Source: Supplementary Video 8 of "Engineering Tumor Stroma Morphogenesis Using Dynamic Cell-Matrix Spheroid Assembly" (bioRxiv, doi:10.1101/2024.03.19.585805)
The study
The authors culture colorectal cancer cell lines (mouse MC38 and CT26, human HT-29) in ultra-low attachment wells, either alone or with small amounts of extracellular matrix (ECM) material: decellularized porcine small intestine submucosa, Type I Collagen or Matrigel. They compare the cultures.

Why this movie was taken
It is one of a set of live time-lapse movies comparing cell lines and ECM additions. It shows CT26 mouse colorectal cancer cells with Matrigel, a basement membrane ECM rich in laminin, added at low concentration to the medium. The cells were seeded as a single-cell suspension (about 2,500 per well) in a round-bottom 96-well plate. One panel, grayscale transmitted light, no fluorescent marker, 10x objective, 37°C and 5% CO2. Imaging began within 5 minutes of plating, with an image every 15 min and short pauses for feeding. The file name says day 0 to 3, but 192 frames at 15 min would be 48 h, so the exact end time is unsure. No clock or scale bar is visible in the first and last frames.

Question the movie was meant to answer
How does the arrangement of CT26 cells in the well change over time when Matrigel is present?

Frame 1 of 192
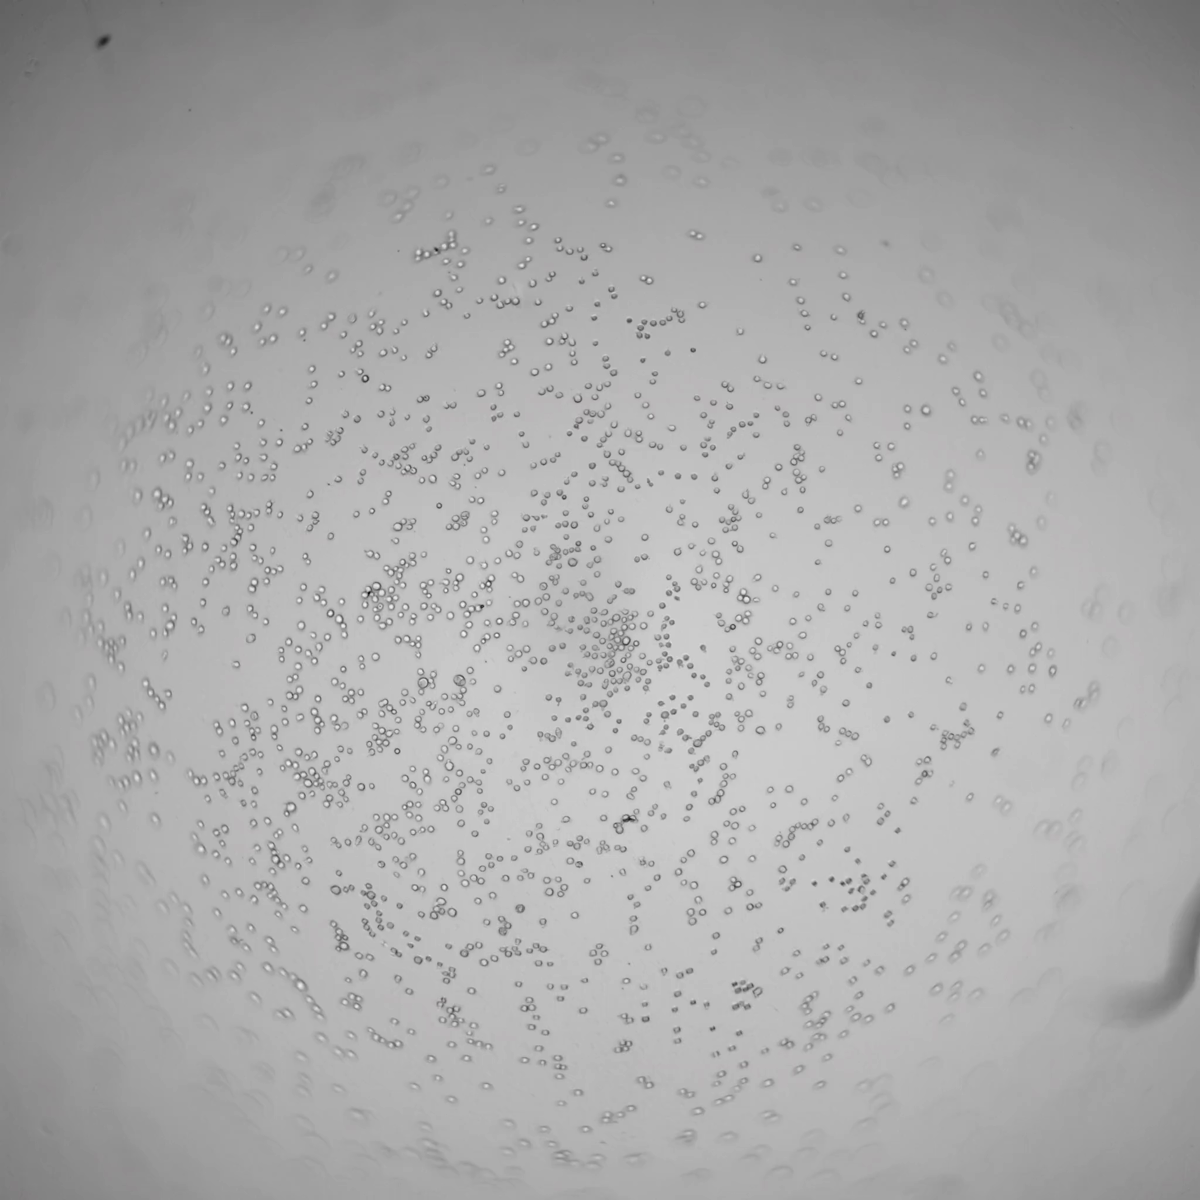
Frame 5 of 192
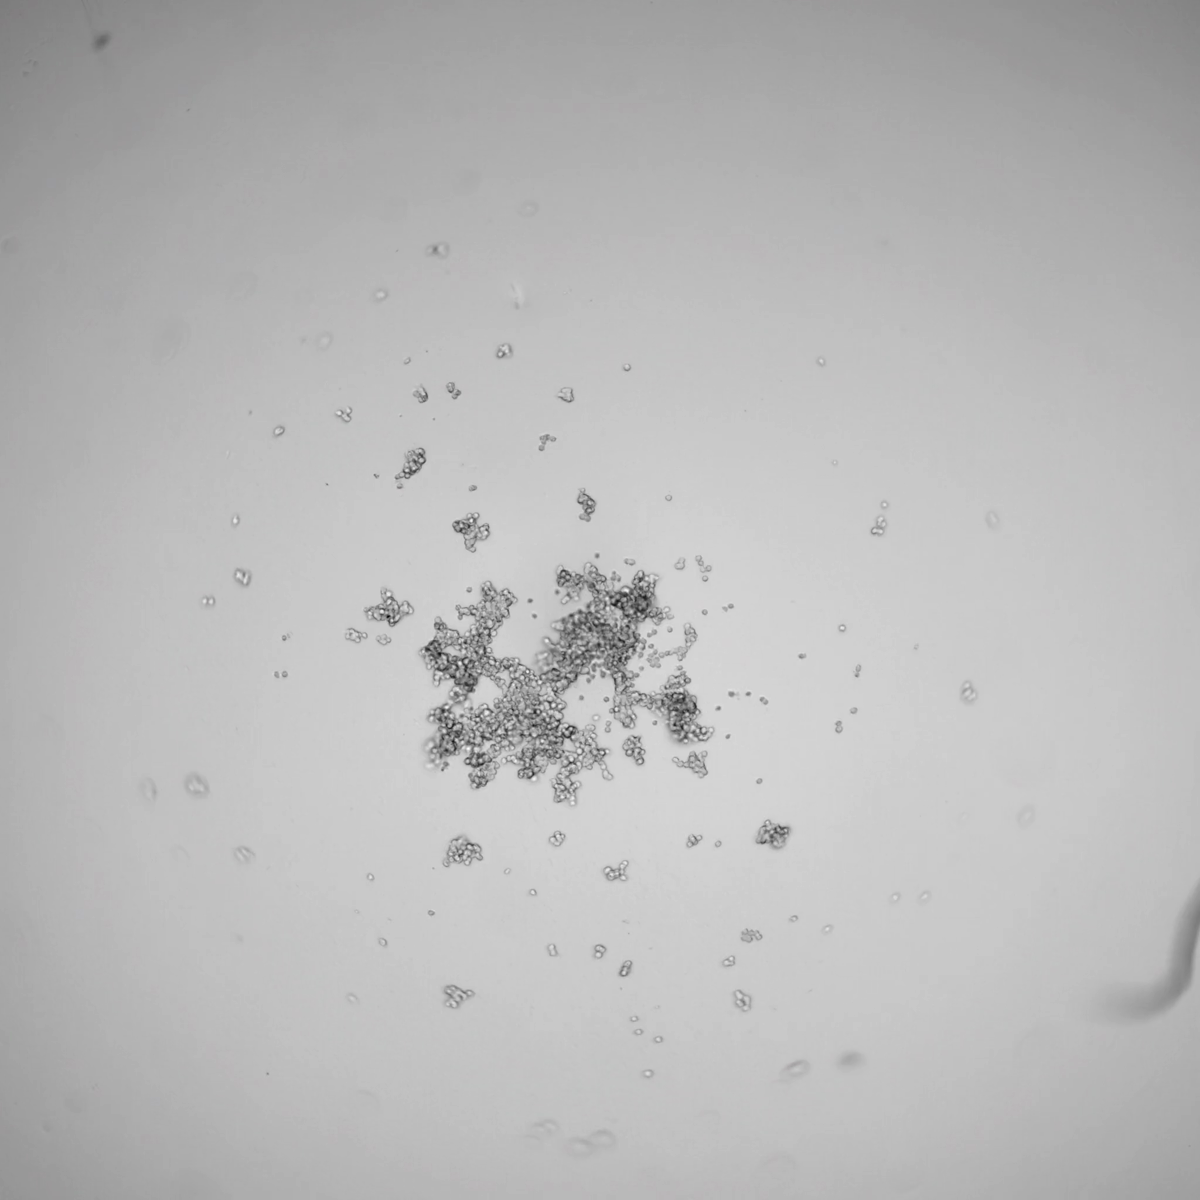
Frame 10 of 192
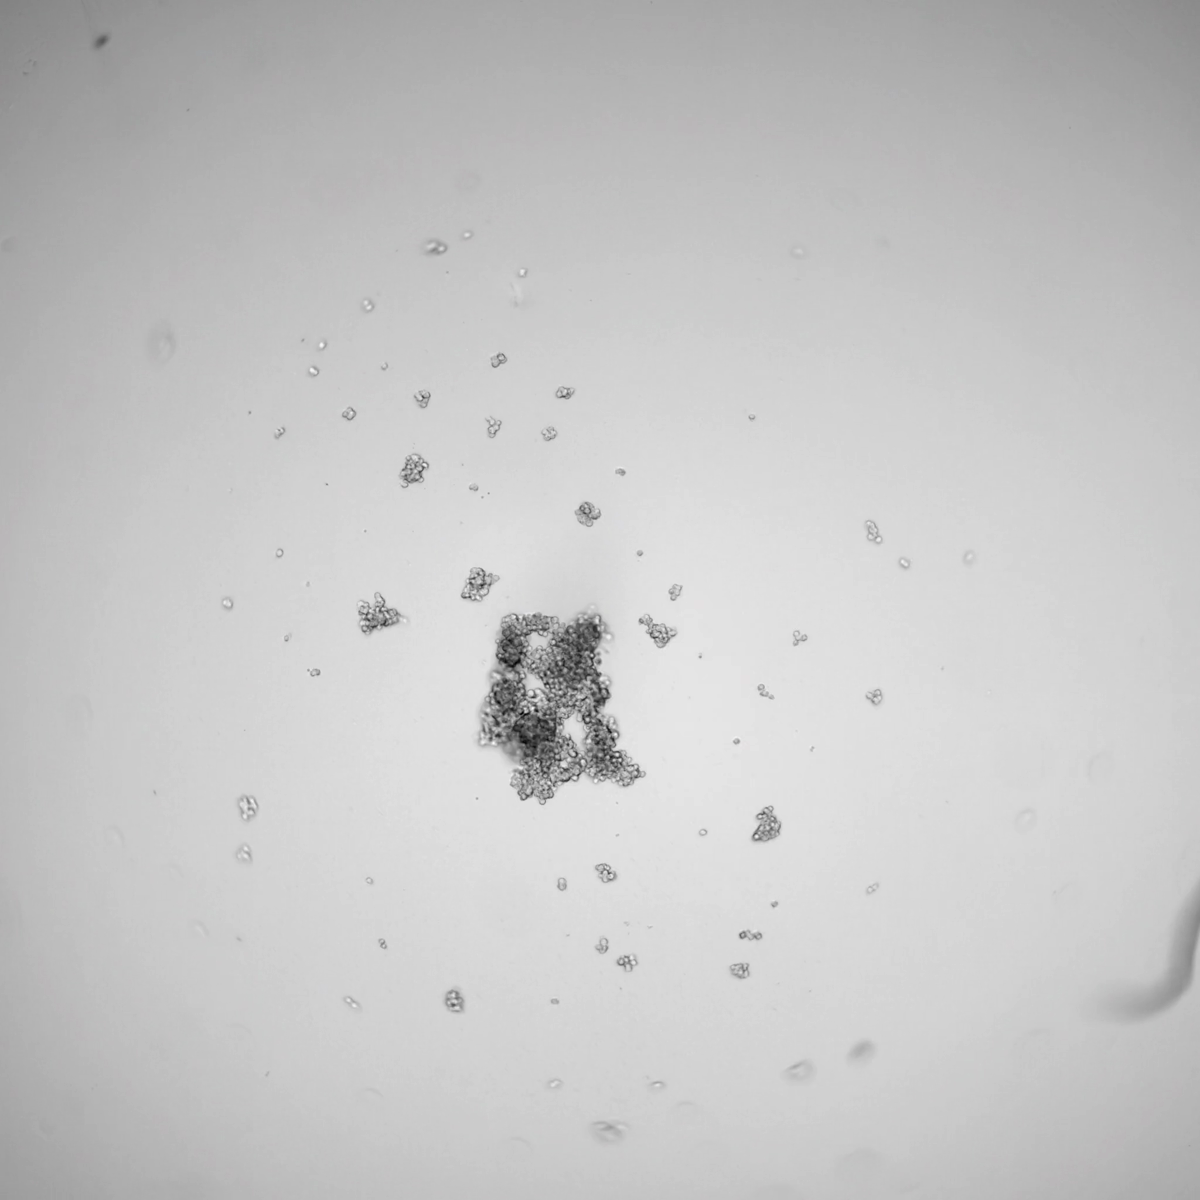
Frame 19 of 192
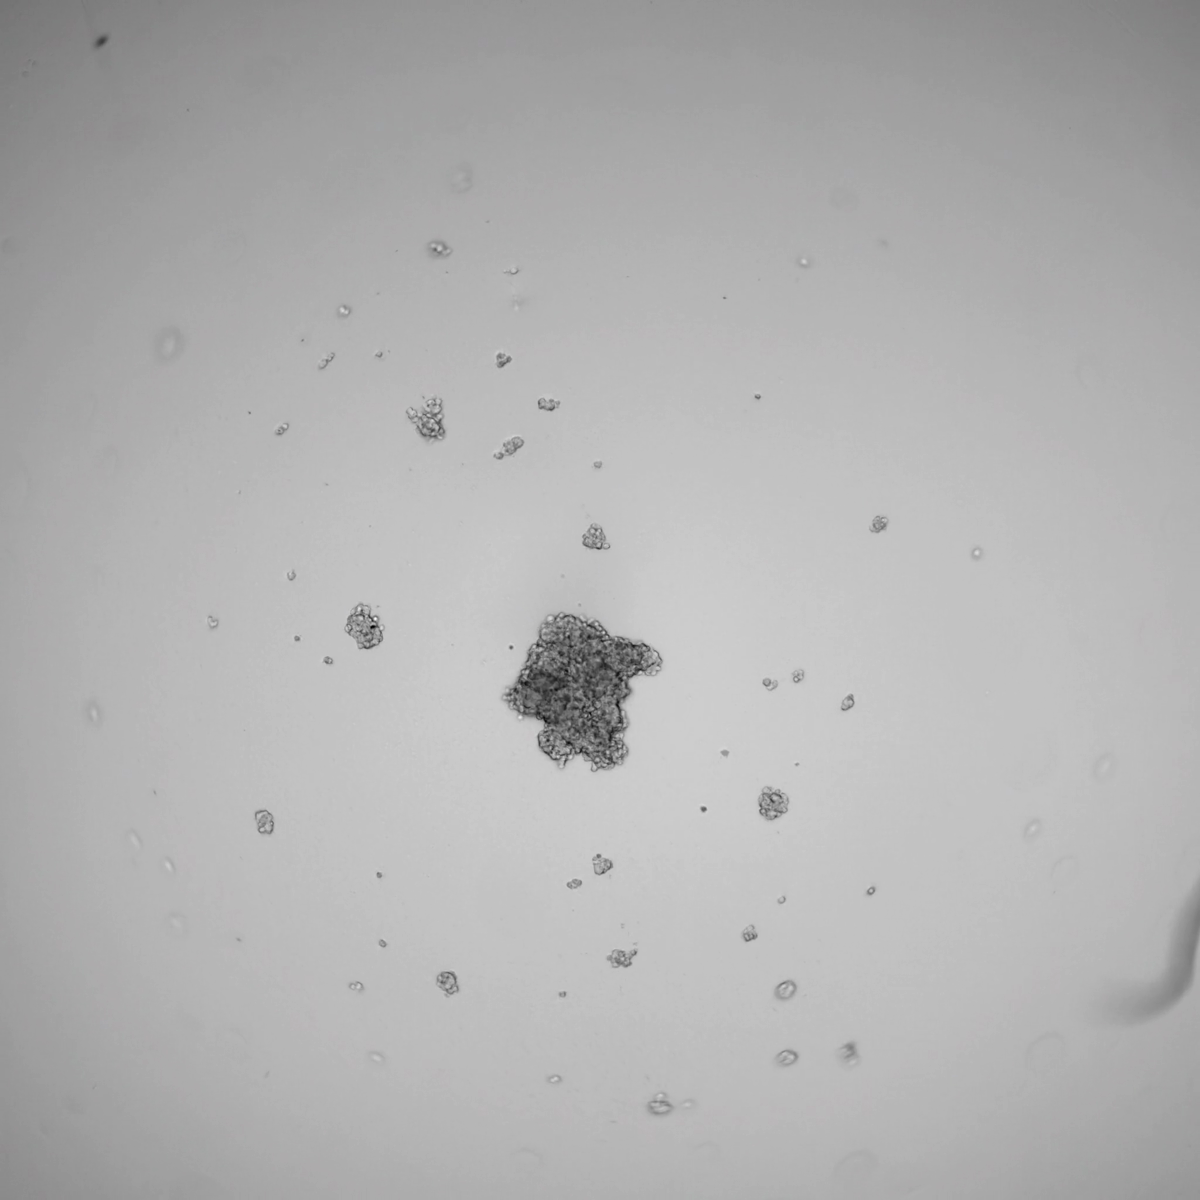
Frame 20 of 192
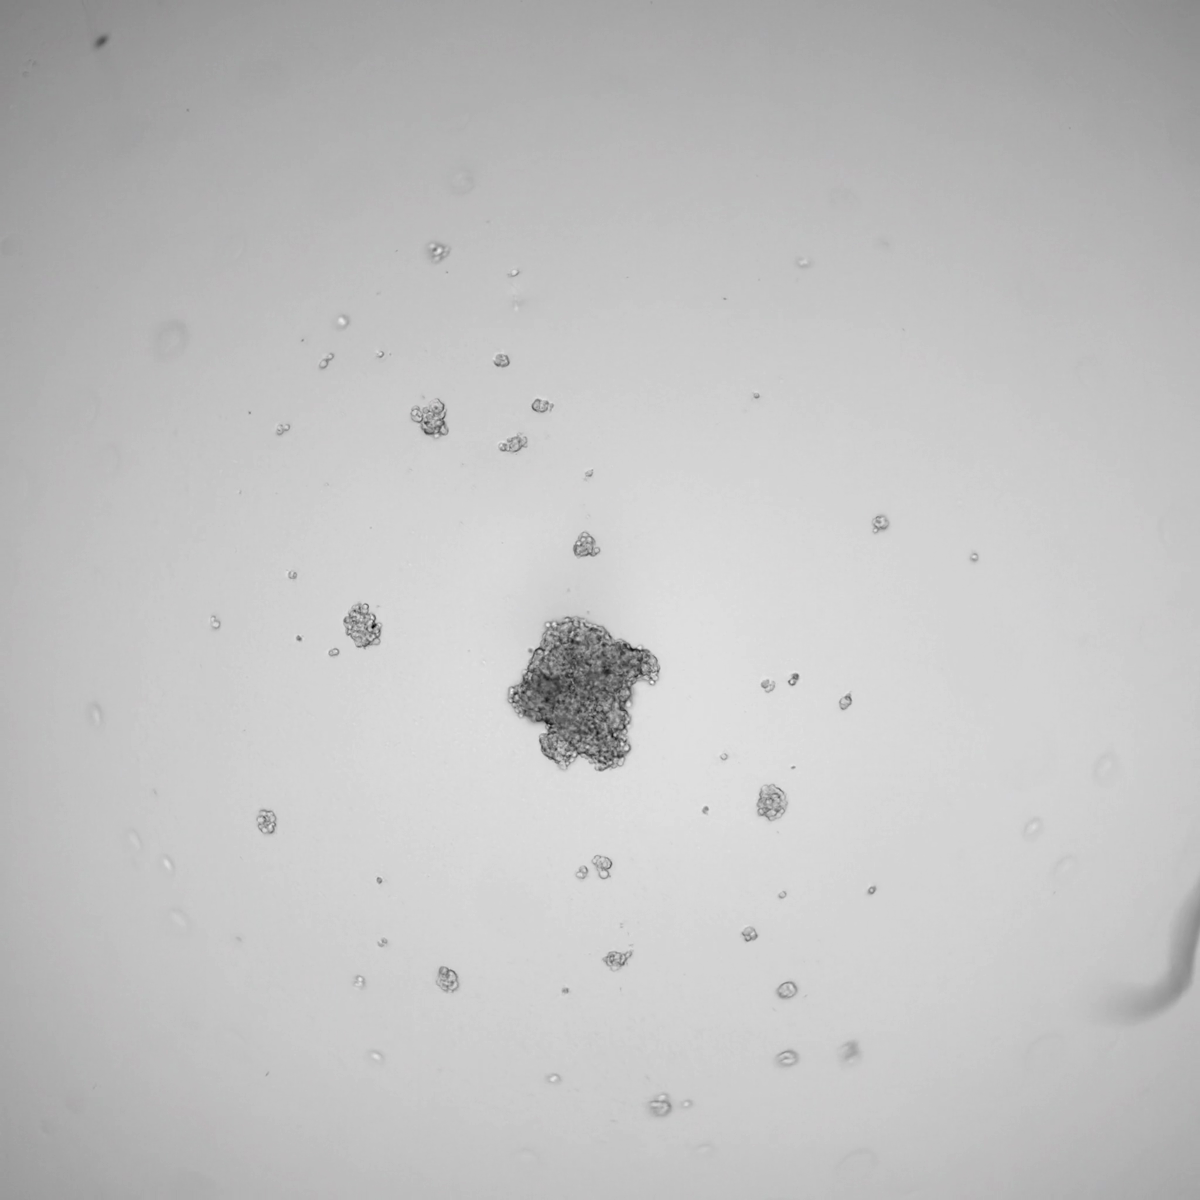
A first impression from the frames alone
Fast gathering stops within about an hour and leaves satellites parked on the slope, as if the dilute Matrigel sets while it warms. Seen: between frames 1 and 5 most cells cross a large part of the well. By frames 10-28 many remaining satellites hardly move, although they lie on the same bowl and are larger and heavier than single cells. According to the earlier notes, the matching matrix-free well keeps almost no satellites. Established: Matrigel is liquid when cold and self-assembles on warming, and laminin can form networks on cell surfaces at low concentration. Inference: cells slide freely until a thin matrix layer assembles, then are held where they are. The matrix would be present from the start but act mechanically only after a delay, fixing which cells form the core and which become satellites. Later creeping would be deformation of that layer. The notes treat gathering mainly as gravity and do not explain the arrest.

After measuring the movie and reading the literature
Dilute matrix leaves tumour cell clusters stranded uphill
In the one filmed well of CT26 tumour cells with dilute Matrigel, most cells reach the bottom within about an hour but roughly 60 cells and clusters stay stranded on the slope, whereas the matching well without matrix keeps fewer than ten after about two hours; why they stop was not tested.

The cause is untested. Beads, adhesion blocking, labelled matrix and delayed Matrigel would decide it, and none can be done on these movies. One well exists per condition.

What is seen is solid. In CT26 with Matrigel, objects on the slope fall from 442 to 66 between frames 1 and 5, then stay near 60 to frame 14. The matrix-free CT26 well starts at 444 and holds nine at frame 8 and four at frame 28. Stranding repeats in two of three other matrix wells, HT-29 with Matrigel and CT26 with Collagen I. The exception, MC38 with Matrigel, clears like MC38 alone; its cells had gathered further by frame 1, so this counts against a general Matrigel effect without disproving one.

The stop is gradual. Clusters staying put number 7 of 62, 9 of 27, 11 of 19 and 15 of 19 across frames 2 to 5; singles lag at about 2 of 39 (not above chance), 4 of 36, 6 of 19 and 6 of 12. Ten of 56 satellites were already in place at frame 2, against 0.4 by chance, while nearby single cells still moved away. Some slowing is only that fast cells leave, and the rare CT26-alone leftovers also sit still.

A bulk gel setting on warming is contradicted by the source: Matrigel at 125 ug/mL has the same G' as medium for 40 minutes and no turbidity rise for an hour. A thin film on the plastic remains possible. I favour local, cell-anchored trapping, close to the authors' cell-mediated mesh, at about 55%; it is inferred.

Stranded clusters later creep inwards. Net motion is near zero from frame 10, then about 0.8-1 px per frame from about frame 14 in CT26; HT-29 rises more gradually, MC38 later, and Collagen I stays near 0.1. I had proposed that clusters are released by rounding up. The test went against it: rounder clusters are not faster (rho -0.21 and -0.13), whereas larger ones are (0.35 and 0.40). Weight on a loosening attachment is simpler, and it also suits the first reader's idea of a deforming layer.

The finding is mostly expected. In PMC5707024, dilute Geltrex given at seeding scatters breast cancer spheroids, but given a day later yields one. The source describes localized Matrigel clusters without measuring their stranding. What remains new is the time course in a few single wells.

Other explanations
1. Matrix setting on warming (first reader). Bulk gel about 3%: Supp Fig 3d shows Matrigel 125 ug/mL G' overlapping RPMI for 40 min, no turbidity rise to 60 min. Thin film on plastic about 20%: bulk tests could miss it; progressive arrest of both singles and clusters and area-dependent creep fit it; arrest beginning by 15-30 min, cell by cell, and the MC38 well fit less well.
2. Raft friction or poor rolling without a tether, about 12%. Rafts start irregular (circularity 0.57 at f3, 0.85 at f10), but rounder clusters do not creep faster (rho -0.21 CT26, -0.13 HT-29), which is against it for the later phase.
3. Gravity and slow survivors alone, about 5%. CT26 alone starts equal and clears. The survivor effect is real and inflates the apparent slowing; the few CT26-alone leftovers also stay (3 of 14 singles, 2 of 8 clusters at f3).
4. Well-to-well variation, plate motion or pipetting, about 5%: cannot be excluded with one well each; the authors note plate motion may slow formation.
5. Imaging artefact, under 1%: cells are visible, dust fixed.

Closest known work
PMC5707024 (opened, passages), nearest: SUM1315 breast cells, liquid overlay. 1-2% Geltrex added just after seeding gives scattered spheroids; added 24 h later, one compact spheroid. Same: dilute basement membrane present during gathering scatters aggregates, and the timing of addition matters. Differs: other line, stills, no tracking. Left as new: only the time course of stranding and the later creep, in single wells.
PMC11260871 (opened, passages): cell attachment thought to concentrate laminin above its critical concentration; mechanism only, no spheroids.
PMC11188064: the source preprint, read through its DOI.
PMC7787963 (abstract only): time-lapse of aggregation on low-attachment plates; no matrix added.

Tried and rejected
Compaction frees the clusters: rejected, speed vs circularity rho -0.21 (CT26), -0.13 (HT-29), f16-37. A strict motionless pause: narrowed, since HT-29 creep rises gradually. 'Creep cannot be passive layer deformation': withdrawn, area dependence is compatible with weight on a softening layer. MC38 as a clean refutation of a film: not used, its cells gathered earlier. Frame 1-2 single-cell tracking: too dense (chance 0.14-0.18). Long collagen tracks: 2 of 112 kept, population values used instead. Collagen frames 2 and 100 are out of focus. First closed-mask shape measure was insensitive. After about f104 CT26 creep returns to about zero while the core moves; not interpreted.

